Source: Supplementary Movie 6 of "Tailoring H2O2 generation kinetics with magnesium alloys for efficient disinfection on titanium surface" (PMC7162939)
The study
The authors connect titanium to magnesium alloys so that hydrogen peroxide (H2O2) forms near the titanium surface, and use E. coli and transgenic zebrafish embryos to test the effects of H2O2 and of the metal systems.

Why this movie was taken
It belongs to a set of six (Movies 1 to 6) of hearts in an untreated control embryo and in embryos given 10, 20, 50, 100 or 200 µM H2O2 in embryo water. By the listed order this file should be 200 µM; the frames carry no label to confirm it. Embryos were treated at 6 hours post-fertilization (hpf), for 2 h according to the text, and filmed live at 72 hpf. The line is Tg(cmlc2:EGFP): green fluorescence marks cardiac tissue, so the green object is the heart; its parts are not labelled. Single panel, one fluorescence channel on a dark background, 320 by 240 pixels, 131 frames of which about 83 are distinct. Frame interval, orientation and scale are not given; no clock or scale bar.

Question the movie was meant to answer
What do the shape and beating of the heart look like at 72 hpf in an embryo treated with this dose of H2O2?

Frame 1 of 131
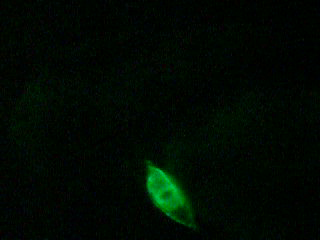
The labelled tissue is the heart muscle of a zebrafish embryo. The cmlc2 promoter drives EGFP in cardiomyocytes, while blood and the endocardial lining stay dark. In a normal embryo at 72 hpf, the heart has looped into an atrium and a ventricle lying largely side by side. Pacemaker cells at the inflow start each beat; excitation crosses the atrium, pauses at the atrioventricular canal, then sweeps the ventricle, typically two to three times per second. H2O2 was given at 6 hpf, when cardiac progenitors still lay in the margin of the gastrulating embryo and no heart existed. The movie therefore tests lasting consequences for heart formation and beating, not an acute effect on working muscle.

Here the myocardium forms one slender spindle tapering at both ends, with no obvious constriction separating two chambers. Its margins are brighter, probably because the wall is seen edge-on there, and the two darker patches inside may be blood-filled lumen or thinner muscle. This shape would fit a poorly looped, stretched heart, but overlapping chambers or an oblique view could also produce it. The cardiomyocytes clearly differentiated enough to express the reporter; whether they contract, and at what phase this frame falls, a single image cannot show.

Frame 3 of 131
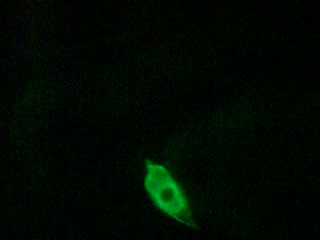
The heart muscle is contracting and relaxing, and different regions are in opposite phases. The narrow end draws in and its dark interior shrinks, while the central dark area opens into a rounder, clearer hole and the opposite end swells into a blunt shoulder beside its tip. Both tips stay nearly fixed, so the wall is deforming rather than the whole heart drifting; those tips are probably the anchored inflow and outflow poles.

The simplest explanation is blood moving within the heart: one compartment empties as its cardiomyocytes shorten, and another fills as its wall relaxes. In a normal heart, atrial contraction fills the ventricle this way, but neither compartment can be named here, and the central hole could be a lumen or the opening between chambers. Out-of-phase movement rules out a tube squeezing everywhere at once, but not an undivided one, because the zebrafish heart tube at 20-30 hpf already contracts by peristalsis (PMC3751826). The embryo has therefore built contracting muscle, though rate and pumping strength remain unknown.

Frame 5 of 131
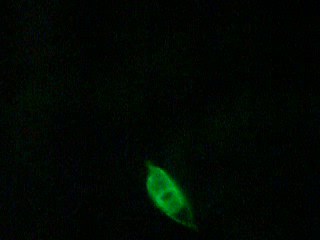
The heart is completing the other half of its cycle: the narrow end relaxes and fills while the muscle around the centre contracts. The narrow end's dark interior reopens behind a thin, bowed wall, and the round central hole is squeezed to a small slanted slit. The blunt end draws in slightly later, losing its shoulder and returning to a smooth taper. This near-return to the opening shape makes a repeating beat likely, though without a frame interval it gives no rate.

The alternation strengthens the case for at least two functional compartments, with excitation reaching them at different times. The narrow end's thin, dim wall would suit an atrium refilling as a thicker-walled ventricle ejects, but that identity is a guess. The closing hole could be ventricular lumen or the atrioventricular opening, and tissue moving through focus could exaggerate its closure. Blood is unlabelled, so flow direction and any backflow remain unseen.

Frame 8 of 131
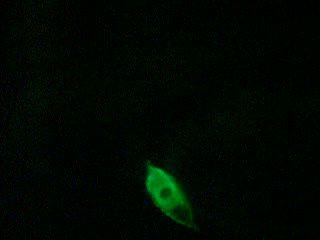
The muscle around the centre has relaxed again, while the narrow end has gone on filling and is now about as wide as it becomes. The central hole widens from a slanted slit to a round opening and shifts slightly toward the blunt end, and the narrow end's dark interior extends further toward the centre than at frame 5. The blunt end has not regained its shoulder, so it probably has not refilled.

This refines the earlier picture of opposite phases: the two regions are offset in time, with an interval when both are open before the next beat begins. In a normal heart, the ventricle starts to relax before the next atrial contraction, and some blood can enter passively before the atrium pushes in the rest. If the narrow end is atrium, this could be that pause, though the identity is still a guess. The hole's second opening supports a repeating cycle, and its return to a round shape suggests the central myocardium relaxes well. Its sideways shift could also mean that tissue is turning through focus.

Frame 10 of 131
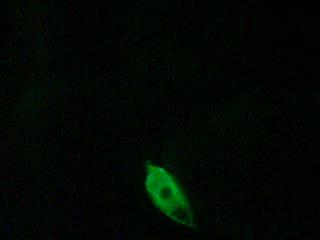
The narrow end has probably started its next contraction, and the blunt end is filling again. The dark interior of the narrow end shrinks modestly as its wall draws in, while the blunt end begins to regain the flattened shoulder beside its tip. The central hole stays round and widens a little further, so the muscle around it remains relaxed.

The heart is approaching, but has not reached, the arrangement at frame 3, when the narrow end was fully drawn in and the blunt end most swollen. It looks most like the shape passed through just before that, at frame 2, which supports a repeating cycle: the centre relaxes first, then the narrow end empties as the blunt end swells. That order would fit an atrium topping up an already relaxed ventricle, although the chambers still cannot be named and blood flow is unseen. The blunt end's late swelling suggests that it fills mainly when the narrow end contracts, but tissue rotating through focus could contribute. About eight frames separate the two matching states; with repeated frames and no known interval, that gives neither a heart rate nor a test of regularity.

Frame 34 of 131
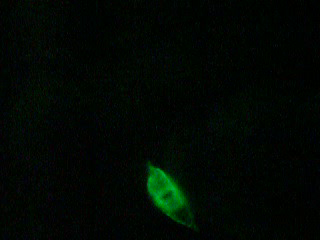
The heart has kept repeating the same contraction pattern over several beats, with no visible loss of movement or change in resting shape. The current frame shows the phase seen at frame 5: the muscle around the centre is contracted, its hole reduced to a slanted slit, while the narrow end holds a wide, dark interior. In the beat just finished, the centre opened first, the narrow end then emptied as the blunt end regained its shoulder, and the central hole closed. The consistent order suggests that excitation still reaches the regions in a fixed sequence, probably led by pacemaker cells.

The hole closes within one or two frame steps, stays a slit for about four or five frames, rounds abruptly, and then widens further as the narrow end draws in. The central cardiomyocytes therefore probably hold their contraction and then let go quickly, and the later widening more likely reflects filling or pulling than slow relaxation. Just before closure, a bright band of muscle rings the hole and separates it from a dimmer interior at the blunt end. That ring could be ventricular wall or an atrioventricular collar; tissue turning into focus could also brighten it. Successive closures come eight to ten frames apart, too few beats yet to judge regularity.

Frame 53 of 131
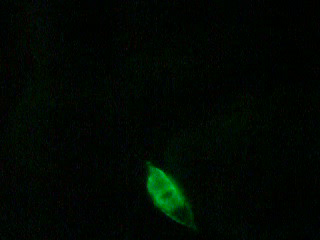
The heart keeps beating in the same sequence, and its contracted shape matches the one at frame 34, so its myocardium shows no visible stretching, weakening or lost region. In the latest beat the central muscle relaxes to a round hole, which widens further as the narrow end draws in and the blunt end regains its shoulder. The hole then closes quickly, and the blunt end tapers again.

As the centre begins to tighten, an indentation briefly separates its bright muscular ring from the dimmer, swollen blunt end. This strengthens the case for distinct compartments, which the resting spindle shape hides. The blunt end may be distensible ventricle or outflow tract taking up blood, though tissue turning through focus could contribute. Its muscle brightens as it tapers, which suggests that it shortens and thickens actively and so favours ventricle. Slit to slit takes about nine frames here, within the eight to ten of the earlier beats, so there is no sign of slowing.

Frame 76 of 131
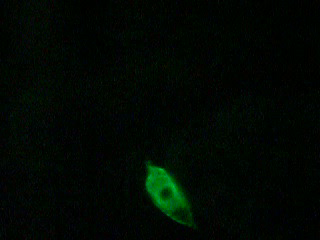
The heart is still beating in the same fixed order, with no visible decline in resting shape or contraction since frame 53. At the current phase the central muscle is relaxed around a round hole, the blunt end has its shoulder, and the narrow end is probably beginning to empty.

The latest beat clarifies the sequence. The hole is widest, and displaced toward the narrow end, when that end is most collapsed, while a notch marks off the swollen blunt end. The hole then snaps to a slit while the narrow end is still small; only afterward does the narrow end reopen, as the blunt end tapers. This order suggests a wave of contraction running from narrow end to centre to blunt end. Blood pushed out of the first compartment could stretch the centre before it contracts, or the contracting narrow end could simply pull the hole open; wall movements alone cannot show which way blood goes.

The slit persists for about five frames before rounding, repeating the held contraction seen earlier. The roughly nine-frame cycle matches the last estimate, but coarse sampling cannot exclude small irregularities.

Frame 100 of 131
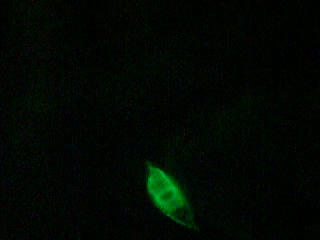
The heart is still beating in the same order, and its contracted shape matches that at frame 34, so its muscle shows no visible weakening or progressive stretching over the recorded beats. At this phase the central muscle is contracted around a slanted slit, the blunt end is tapered, and the narrow end has a wide, dark interior.

The latest beat repeats one timing clearly: the central hole has already closed to a slit while the narrow end is still small, and that end widens afterward. The narrow end therefore probably refills during central contraction, as an atrium would while the ventricle ejects, though its identity remains unproven.

Early in that contraction, a bright rim also outlines muscle between the hole and the narrow end. The central compartment may therefore extend beyond the hole, which would then be only part of its lumen or an opening into it; overlapping walls could look the same. Persistent beating does not rule out an H2O2 effect on heart shape, which needs the control for comparison.

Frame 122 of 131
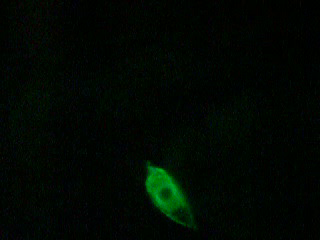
The heart keeps its rhythm and order of contraction, and its muscle looks unchanged from frame 100 apart from the phase of the beat. Here the central myocardium is relaxed around a round hole, the blunt end has partly regained its shoulder, and the narrow end is only slightly reduced, so its next contraction is probably just starting. The heart last held this shape about nine frames ago, agreeing with the earlier cycle estimates.

In the beat between, the narrow end collapsed while the hole reached its widest. The hole then narrowed inside a bright ring of muscle while the blunt end was still swollen, and the blunt end tapered as the narrow end reopened. The ring has dimmer tissue on both sides, which would suit a muscular collar between compartments, though overlapping walls could look the same.

The embryo sustains coordinated beating, but its slender heart shape still needs the control before H2O2 can be blamed.

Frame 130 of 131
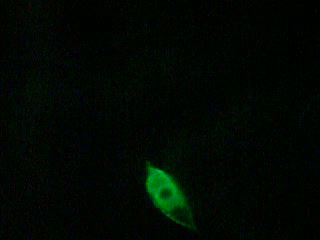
The heart completes one more beat in the established order and, as the recording ends, its central muscle has relaxed before the narrow end's next contraction. During the beat, the narrow end collapsed as the central hole reached its widest; the hole then narrowed inside bright muscle while the narrow end was still small and the blunt end swollen, and the narrow end reopened as the blunt end tapered. Now the hole is round again and the narrow end still wide, the pause seen at frame 8.

The bright bands beside the hole fade as it rounds, so they probably reflect cardiomyocytes shortening and thickening the wall, though tissue turning through focus could do the same. The hole again went from slit to nearly round in a single frame step, as expected if a held contraction is followed by quick release.

This embryo sustained coordinated, sequential beating to the end. Heart rate in real time, blood output and any H2O2 effect on the slender shape remain unresolved without timing and the control.

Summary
The heart muscle of this embryo, marked by cmlc2-driven EGFP, contracts in a repeating sequence. The narrow end draws in while the central dark hole is widest and the blunt end swells. The hole then snaps to a slanted slit while the narrow end is still small; the narrow end reopens as the blunt end tapers. After about five frames as a slit the hole rounds abruptly, as at frames 8 and 130. The sequence fits atrial then ventricular contraction, probably driven by pacemaker cells. The narrow end is probably the atrium: in the embryos listed as control and 10 µM, a dim, thin-walled chamber beside the yolk empties at the same phase. Flow direction is not shown.

Fourteen closures of the hole occur, 8 to 10 frames apart (average 9.3). The heart skips no visible beat and does not progressively slow, within about one frame per beat. Contracted shape is similar at frames 34 and 100, and relaxed shape at frames 8 and 130. Real time is unknown, so beats per minute cannot be given.

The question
The movie answers this partly. This heart is a slender spindle, about twice as long as wide, with nearly stationary tips and no lasting constriction (frames 1, 8, 34, 100, 130). At least two compartments contract out of phase (frames 3, 5 and 10). The control in the same set, also in side view with head and yolk similarly placed, is compact, about 1.3 times as long as wide; the 10, 50 and 100 µM hearts and a second untreated heart lie at 1.5 to 1.8. This heart is therefore the most elongated of the six compared, as expected if it were stretched or poorly looped, though tilt or overlapping chambers could contribute.

Beating is regular but probably slower. The control, 10 and 100 µM movies share this file's pattern of repeated frames, and their cycles take about 7.4 to 7.5 frames; if the frame interval is the same, this heart beats about 20% slower. With one embryo per dose, and the dose inferred from file order, neither difference can be blamed on H2O2. Ejected volume and blood flow are not measurable.

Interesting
1. Narrow end and centre contract one-to-one, in fixed order, so conduction between chambers probably survived the early treatment. The slower beat could then reflect a slower pacemaker, or temperature, handling or normal variation. I am confident of the order, less of the cause. Timed high-speed calcium or voltage imaging of many embryos per dose would test it.

2. A bright ring surrounds the closing hole, with a notch beside the swollen blunt end (frames 50 and 116). Similar rings appear in the 10 and 100 µM hearts and a second untreated heart, so the ring is unlikely to be an H2O2 effect. It could be an atrioventricular collar, contracted atrium or ventricular wall. Light-sheet imaging with chamber-specific myosin and endocardial markers would identify it.

3. The hole is widest when the narrow end is most collapsed (frames 68 and 124). Incoming blood may stretch the centre, or the shortening narrow end may pull it open between nearly fixed poles. The timing is secure, the mechanism a guess. Tracking labelled red cells would show filling; temporarily stopping the heartbeat, then locally stimulating the narrow end in a blood-free heart, would test pulling.

